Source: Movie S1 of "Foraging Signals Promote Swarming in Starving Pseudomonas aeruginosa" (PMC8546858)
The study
The authors spot the bacterium Pseudomonas aeruginosa PA14 on semisolid (0.6%) agar and test how nutrients, a low dose of ethanol and particular regulatory genes affect swarming, a collective movement over a surface.

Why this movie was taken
To compare three strains side by side on different media. Each 90-mm plate carries wild-type PA14 (12 o'clock), an erdR mutant (4 o'clock; lacks a response regulator linked to ethanol oxidation) and an rhlR mutant (8 o'clock; lacks a quorum-sensing regulator). Four plates, labelled in the frames: top left, mPGM (peptone medium) with 0.1% ethanol; top right, M9 without ethanol; bottom left, 0.125× M9 (glucose and casamino acids cut to one-eighth) without ethanol; bottom right, 0.125× M9 with 0.1% ethanol. The written caption calls the first plate "1× M9 PGM"; the frame label says mPGM. Greyscale whole-plate views; no fluorescent marker is mentioned. Printed clocks (hours:minutes) run from 00:00 to about 24:00; no scale bar.

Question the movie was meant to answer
How does each strain's colony change over time on each medium, and do strains or media differ?

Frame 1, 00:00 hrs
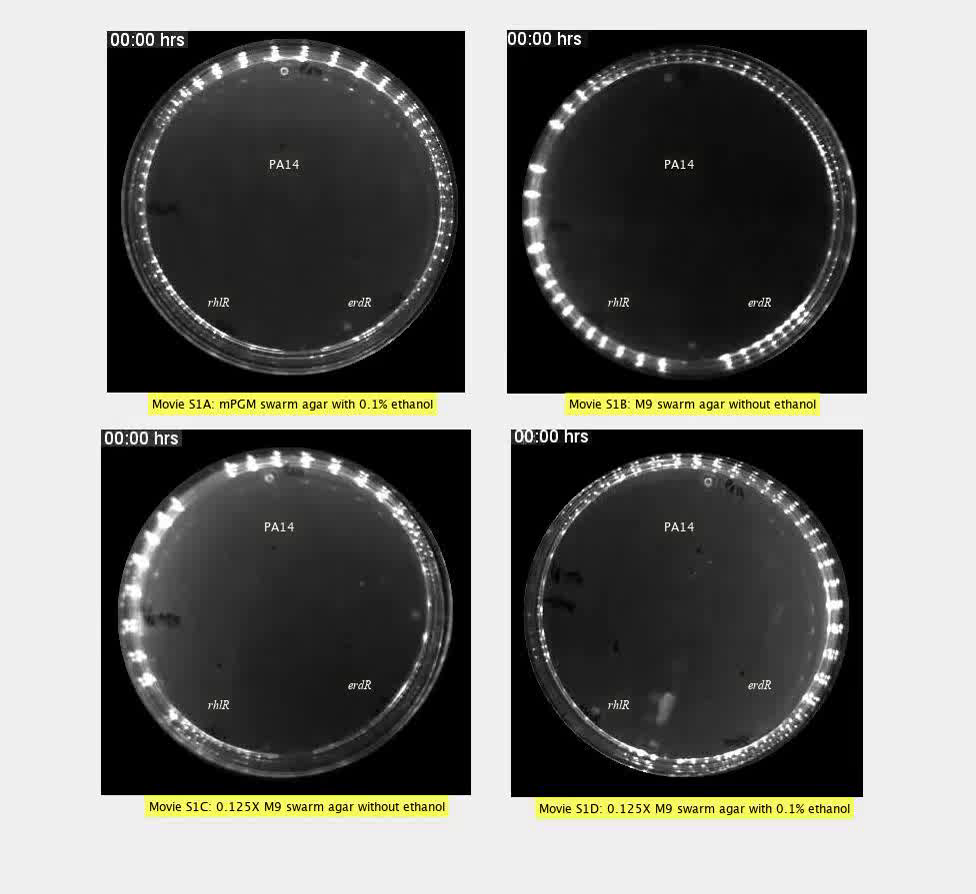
Each plate carries three inocula of motile, rod-shaped *P. aeruginosa* on agar soft enough for a group of cells to spread across its surface. In earlier work, swarming PA14 cells used flagella for thrust and rhamnolipid surfactants, with their precursors, to lower surface tension and extend a thin wet film, often as branching tendrils. RhlR, activated with its signal C4-homoserine lactone as the population becomes dense, turns on the rhamnolipid genes, so the *rhlR* mutant tests whether spreading depends on this quorum-sensing arm. ErdR is linked to the pathway that oxidises ethanol through acetaldehyde to acetate, so the *erdR* mutant asks whether cells must process ethanol for it to affect them. The media vary the food supply and ethanol, though the mPGM plate differs from the others in more than ethanol.

At 00:00 no strain has built a visible colony: the agar at all three positions on every plate is uniformly dark, because the inoculated cells are still too few to scatter much light. The pale smear near *rhlR* on the 0.125× M9 plus ethanol plate is already there at time zero, so it is probably not growth. The cells are presumably adapting to the surface and beginning to divide, well short of quorum density, though neither process can be seen here.

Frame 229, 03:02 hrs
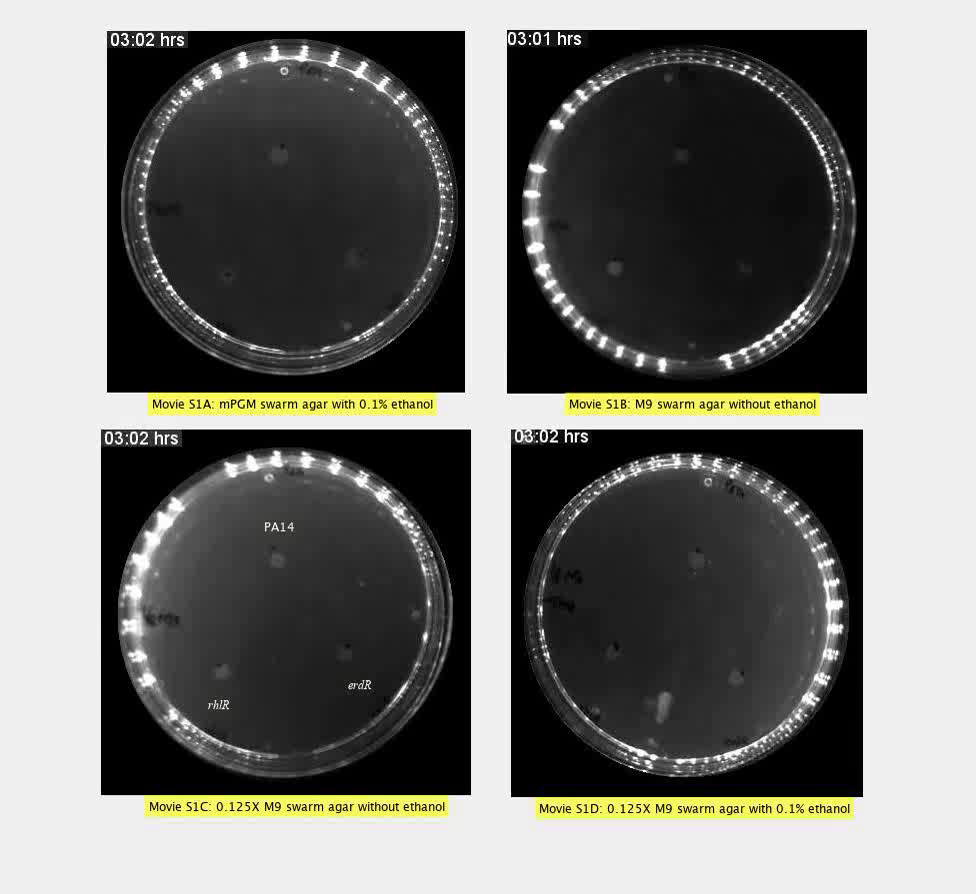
All three strains are now multiplying within their inoculation spots but not yet swarming. By about 03:00 each has formed a faint, rounded patch on every plate, as accumulating cells scatter more light. The first patches emerge between roughly 01:30 and 02:00, on the one-eighth M9 plates as well as the richer ones, so even the reduced food supply supports this early growth. The *erdR* and *rhlR* mutants also form patches, so neither regulator is needed for this stage, and ethanol makes no obvious difference between the two 0.125× M9 plates.

The patches become denser while their edges stay nearly fixed, with no tendrils. The cells have probably not yet made enough surfactant and wet film to move outward together. On full M9, *rhlR* looks densest; a larger inoculum could explain that as readily as faster growth. On mPGM, both mutants remain fainter than wild type, but such weak contrast cannot establish a growth defect.

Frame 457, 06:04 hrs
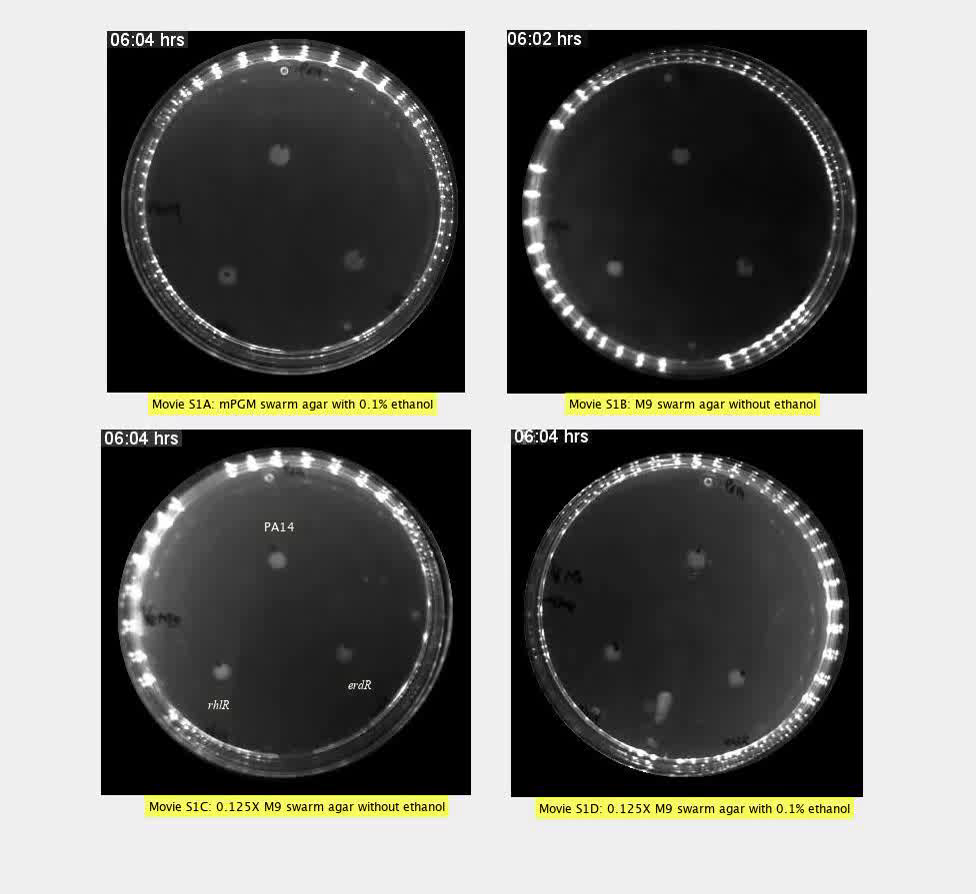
The cells are still adding biomass in place, and no strain has begun to swarm by about 06:00. Every patch scatters more light than at 03:00, yet their edges have barely moved and none has put out a tendril. Growth has therefore not yet become outward movement, even for wild type on one-eighth M9. As wild type and *rhlR* are equally confined, nothing visible yet depends on RhlR. In wild type, C4-homoserine lactone is probably building up with density, but rhamnolipid and wet film may still be too scarce for flagella to drive the group outward.

Wild type and *rhlR* on ethanol-free one-eighth M9 have brightened at least as much as any strain on mPGM, so the reduced food supply has not obviously held back growth so far, although lighting differs between plates. On mPGM, *erdR* has become a clear patch, so its earlier faintness looks more like a delay or a smaller inoculum than failed growth. On both ethanol-free plates *erdR* is the faintest strain, which failure to oxidise added ethanol cannot explain; inoculum size or uneven lighting could.

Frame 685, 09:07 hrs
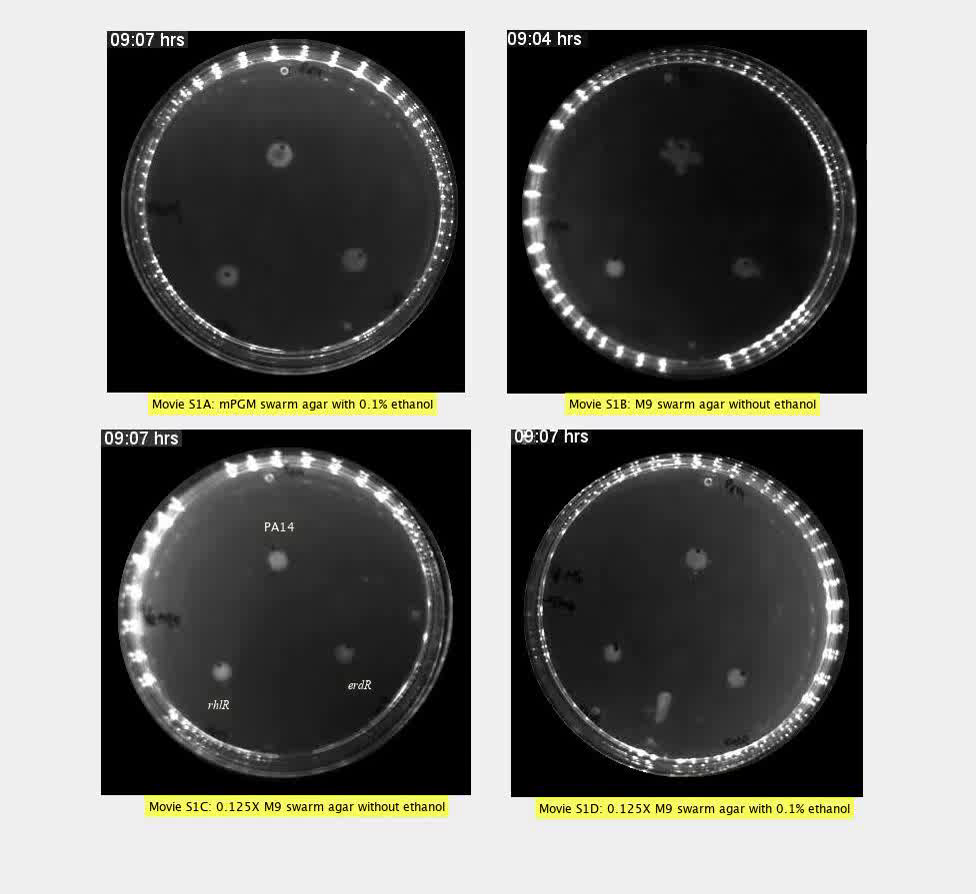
Wild type on full M9 has now switched from growing in place to swarming. Its patch keeps a near-fixed edge until about 08:00, turns irregular by 08:35 and has several blunt lobes by 09:04. Such a sudden start after hours of confinement fits a threshold: enough cells, RhlR-driven surfactant and wet film for flagella to push groups outward. The lobes are faint, probably because cells are spreading as a thin layer. *erdR* begins to follow, with a small bulge toward the plate edge, so ErdR is not strictly needed to start moving here; its lag could reflect its sparser patch.

*rhlR* stays compact on the same plate although it is the densest patch. This is the first visible sign that spreading needs RhlR, and poor growth cannot explain it. Nor is biomass enough for wild type: its bright mPGM patch has no tendrils. Both one-eighth M9 plates also remain confined, with or without ethanol, so reduced nutrients may be delaying the switch.

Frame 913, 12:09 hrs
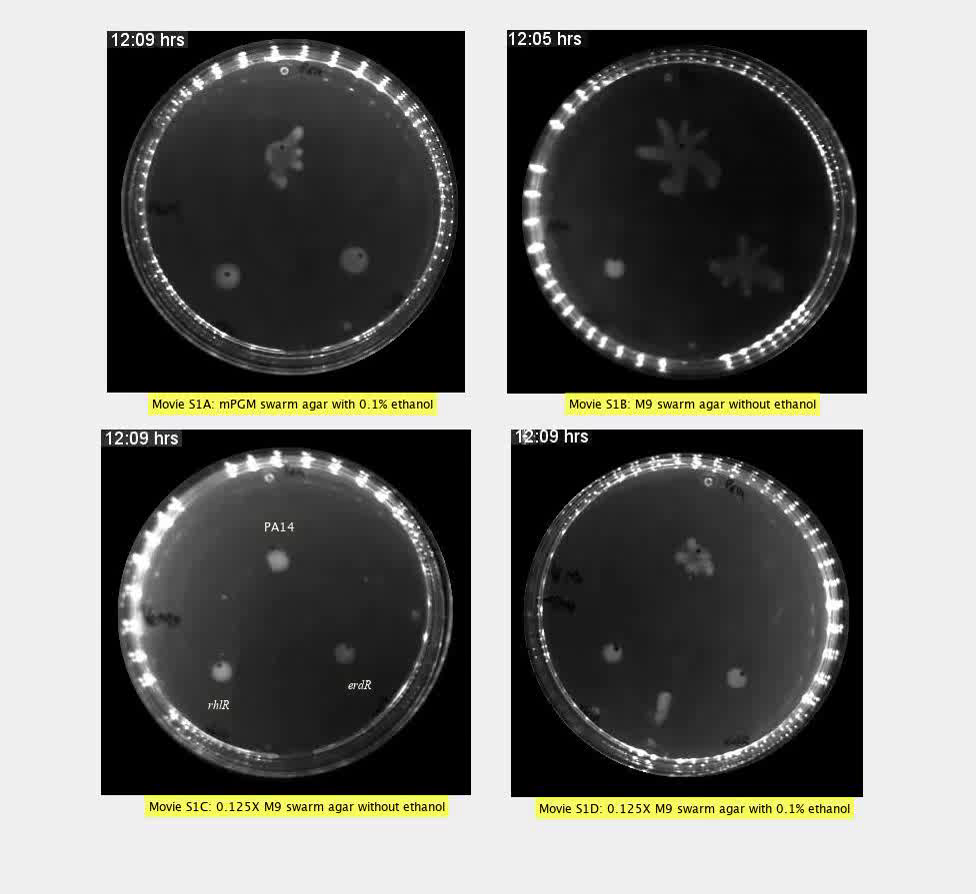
Swarming has spread to three of the four plates, and ErdR now matters where ethanol is present. On one-eighth M9, wild type with ethanol roughens its edge by about 10:00 and has several short lobes by 12:09, while without ethanol it stays compact. Probably, oxidising ethanol supplies carbon or a signal that makes up for scarce nutrients. The *erdR* patch beside it has not moved, as expected if cells must process ethanol, although a delay or accumulated intermediates could also hold it back.

*erdR* is not simply unable to swarm: on ethanol-free M9 it sends out several tendrils, following wild type, whose tendrils lengthen by roughly 2 mm per hour. On mPGM, wild type breaks out around 10:10, close to its start on one-eighth M9 with ethanol, so its earlier confinement was a delay, but *erdR* only widens slightly as a disc.

*rhlR* puts out no tendrils anywhere, strengthening the case that surfactant-dependent spreading needs RhlR. On ethanol-free one-eighth M9, two small extra colonies appear between about 10:40 and 11:40, one close to *rhlR* and one between *rhlR* and wild type. They probably grow from stray cells or a contaminant, as neither strain's patch reaches them.

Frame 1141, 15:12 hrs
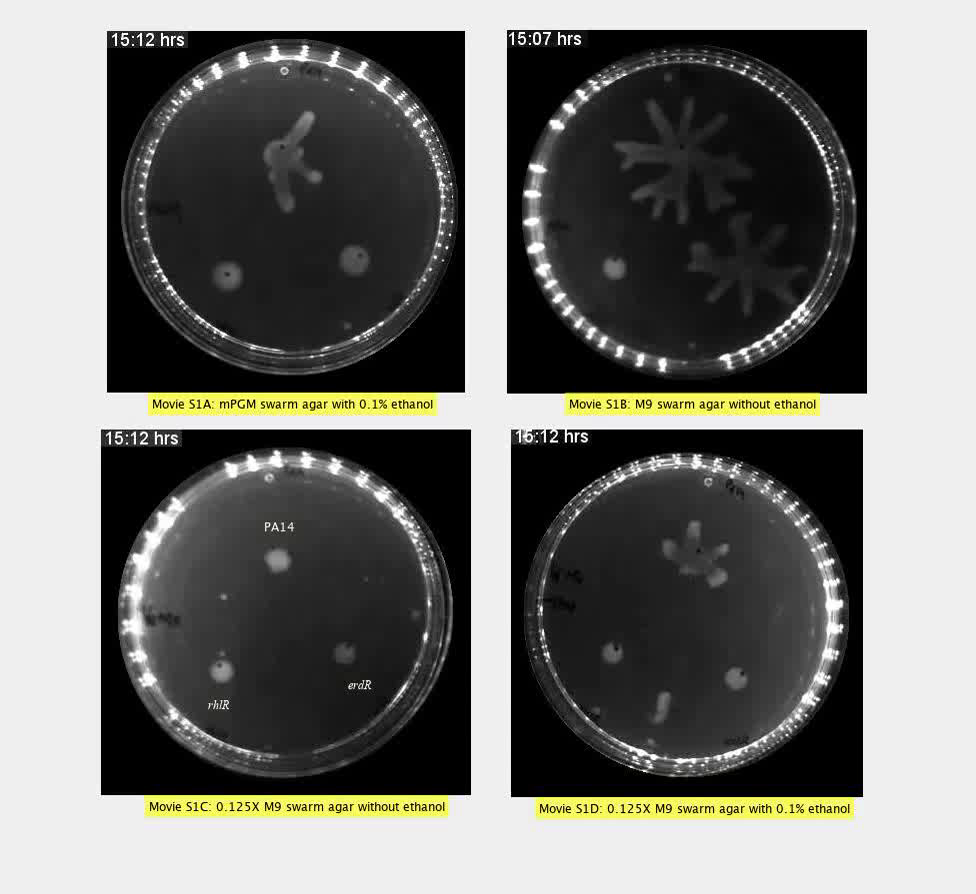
Where swarming has begun, it is now running steadily, with tendrils advancing at their tips and splitting. On ethanol-free M9, wild type and *erdR* tips both advance about 2 mm per hour, so *erdR* started late but moves about as fast, and surfactant and flagella must work well enough without ErdR here. Wild type's blunt lobes fork into narrower branches, probably as the spreading film becomes unstable at its front. Facing tendrils of the two strains remain separate; surfactant may repel them, or they may not have met yet.

On mPGM, wild type concentrates growth into three thick tendrils. *erdR* and *rhlR* both merely widen slightly as smooth discs, so the *erdR* widening probably reflects growth, not swarming.

On one-eighth M9 with ethanol, wild type's lobes become short tendrils, while *erdR* stays put. Without ethanol, wild type is still compact about five hours after its ethanol-fed counterpart began moving, which strengthens the case that ethanol promotes swarming when nutrients are scarce.

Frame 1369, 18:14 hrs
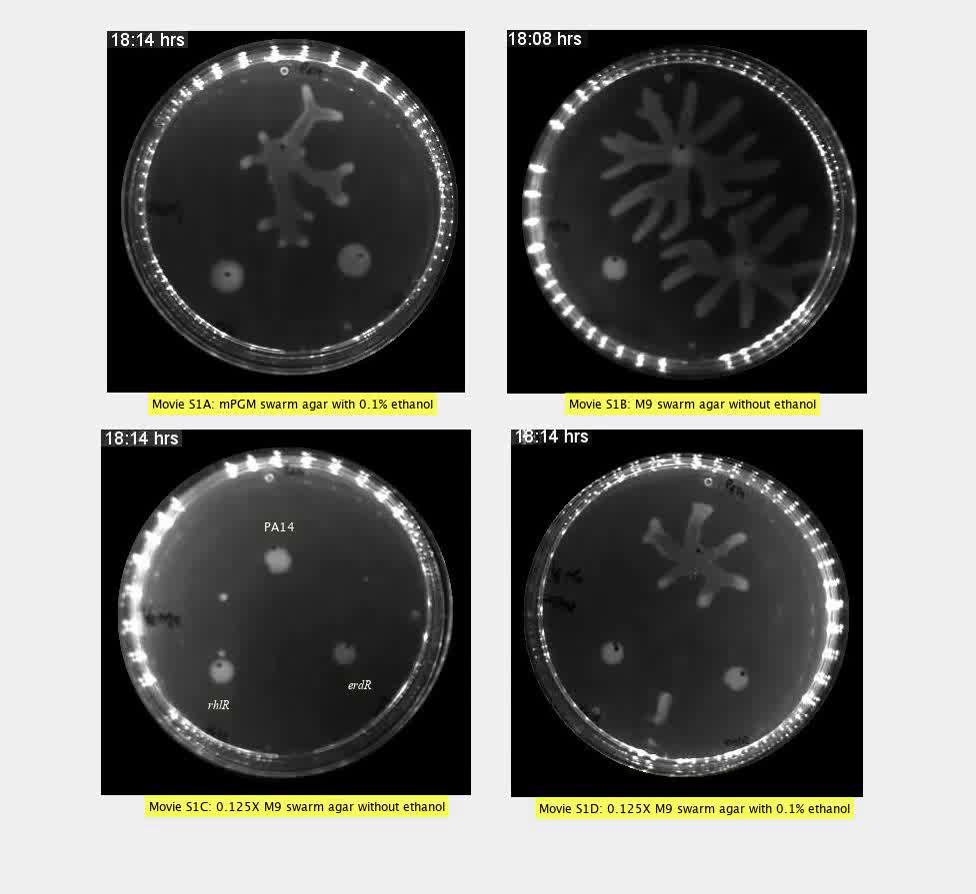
Wild-type swarms are now multiplying their tendrils, both by splitting tips and by starting new branches. On mPGM, the three thick tendrils broaden at their ends and fork between about 16:45 and 18:14, the one pointing to the plate centre after first budding branches from its sides. The flank of the original patch that had stayed smooth also erupts, with one new tendril from about 16:10 and another near 17:00. Fronts several millimetres apart become unstable within about two hours, so a shared condition, such as film thickness or cell supply, probably sets the timing. On one-eighth M9 with ethanol, short tendrils lengthen and more than one forks. Tips on both plates scatter more light than the stalks behind them, suggesting cells pile up at the advancing edge.

On full M9, the wild-type and *erdR* tendrils that point straight at each other stop by about 16:00 to 17:00, leaving a gap of a few millimetres, while other tips of both swarms keep going. That favours mutual avoidance over simply not having met, perhaps through surfactant or local depletion of food. Tendrils of one swarm also keep apart, so the avoidance need not distinguish strains.

*erdR* still does not swarm on either ethanol plate, and *rhlR* on none. Without ethanol on one-eighth M9, wild type remains compact; its edge looks slightly scalloped, possibly a first hint of instability.

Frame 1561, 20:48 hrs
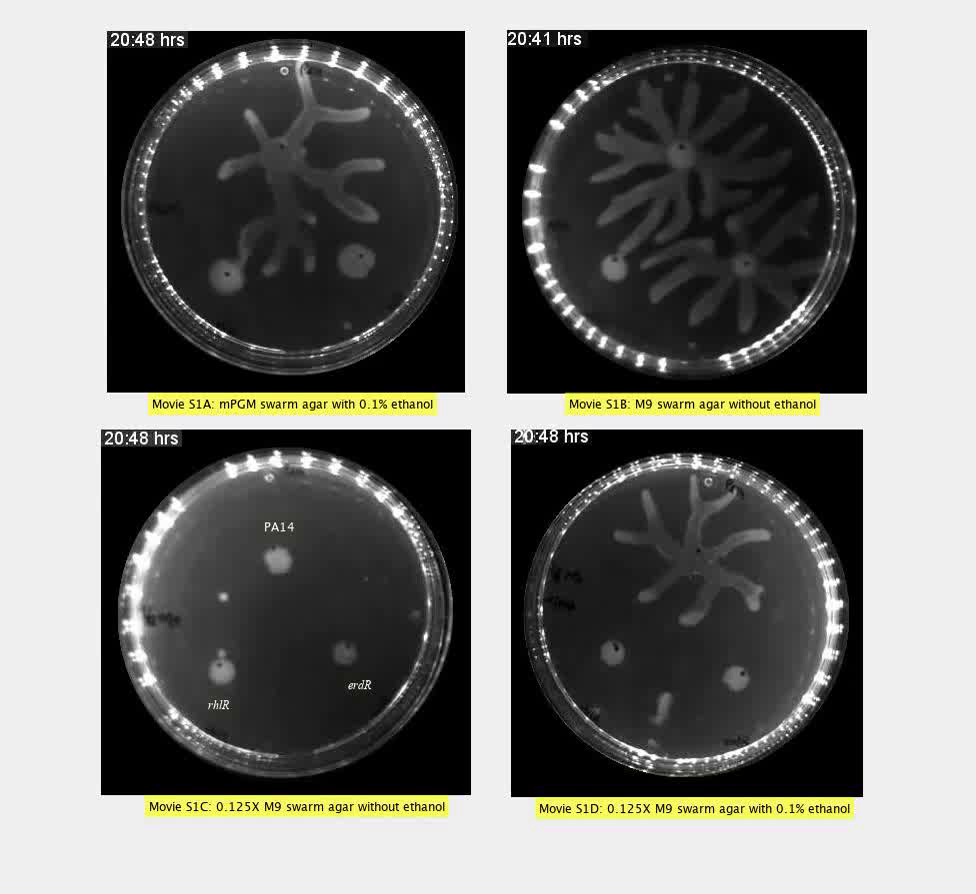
Wild-type swarms now run up to *rhlR* colonies, a contrast with how they treat swarming *erdR*. On mPGM, a branch of the tendril nearest *rhlR* bends toward that disc and meets it by 20:48; on full M9, a wild-type tip reaches the *rhlR* edge or nearly so. On M9 the facing wild-type and *erdR* tendrils still stay mostly separate. Since *rhlR* cells also consume food, depletion alone explains this poorly. Mutual surfactant repulsion, which *rhlR* probably cannot provide, fits better, although two encounters are few; in other work, tendrils are thought to avoid one another by sensing surfactant (PMC10327653).

On both ethanol plates, wild-type fork arms become long tendrils, the fastest advancing nearly 4 mm per hour on mPGM and about 3 mm per hour on one-eighth M9, with tips still denser than stalks. On crowded M9, most tips have slowed from about 2 to 1 mm per hour or less, perhaps because free space or food is running short.

Without ethanol on one-eighth M9, the wild-type edge is more clearly scalloped but puts out no tendrils. *erdR* on mPGM also becomes slightly uneven at its edge, while remaining a disc.

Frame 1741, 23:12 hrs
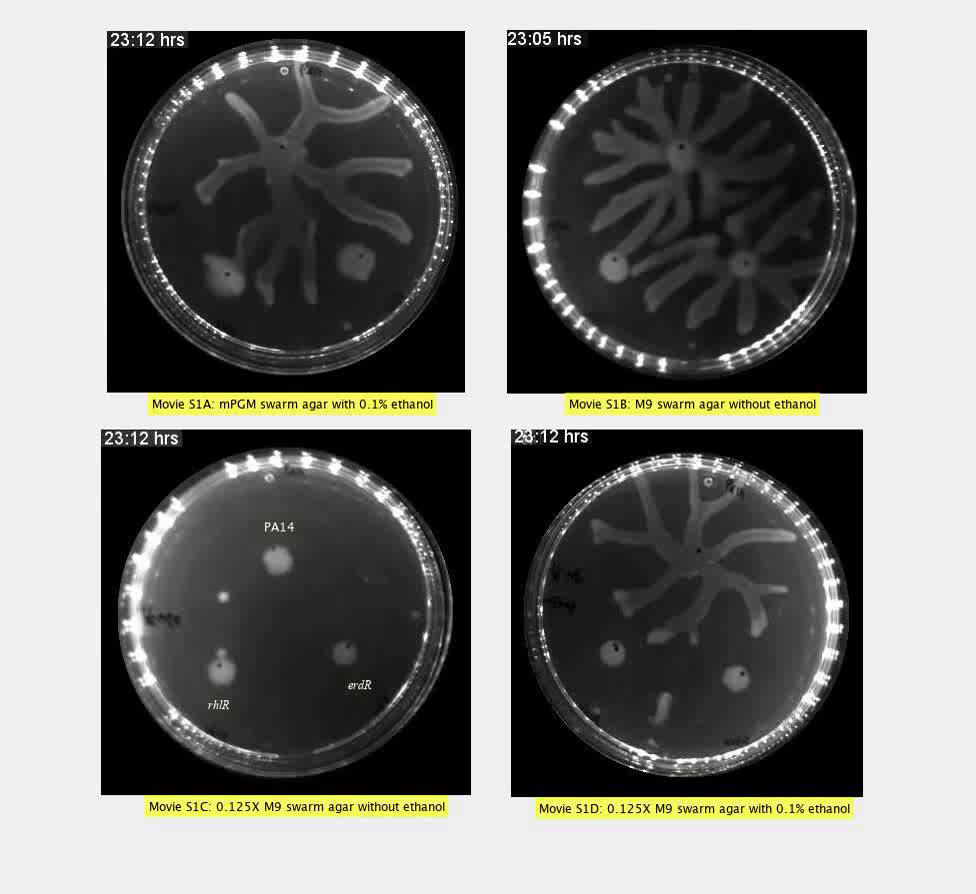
The *rhlR* colony on mPGM begins to spread only after wild type reaches it, which suggests that *rhlR* lacks something its neighbour can supply. Within about 40 minutes of contact the disc starts to swell on the two flanks to either side of the junction, while the part next to the joining tendril thins. By about 22:00 one flank has a blunt bulge, which is clearly elongating by 23:12. Either wild-type surfactant is mobilising *rhlR* cells, which presumably still have flagella, or wild-type cells are spreading through the colony; without labels the two look alike. Wild-type C4-homoserine lactone is a less likely rescuer, because *rhlR* lacks its receptor.

Contact is not enough on full M9: there *rhlR* remains a round disc more than two hours after a wild-type tip reached it. As that swarm has itself almost stopped, a spreading neighbour or a suitable medium may also be needed. An *erdR* tip also closes on this *rhlR* edge, so *erdR*, like wild type, is not turned away. Most other tips there barely advance, consistent with crowding or depleted food.

Where ethanol is present, the fastest wild-type tips still gain about 3 to 4 mm per hour on mPGM, and several fork on one-eighth M9. *erdR* puts out no tendrils on either, although its mPGM disc now has short blunt lobes, up to about 2 mm beyond the rest of its edge. Without ethanol, one-eighth M9 is essentially unchanged.

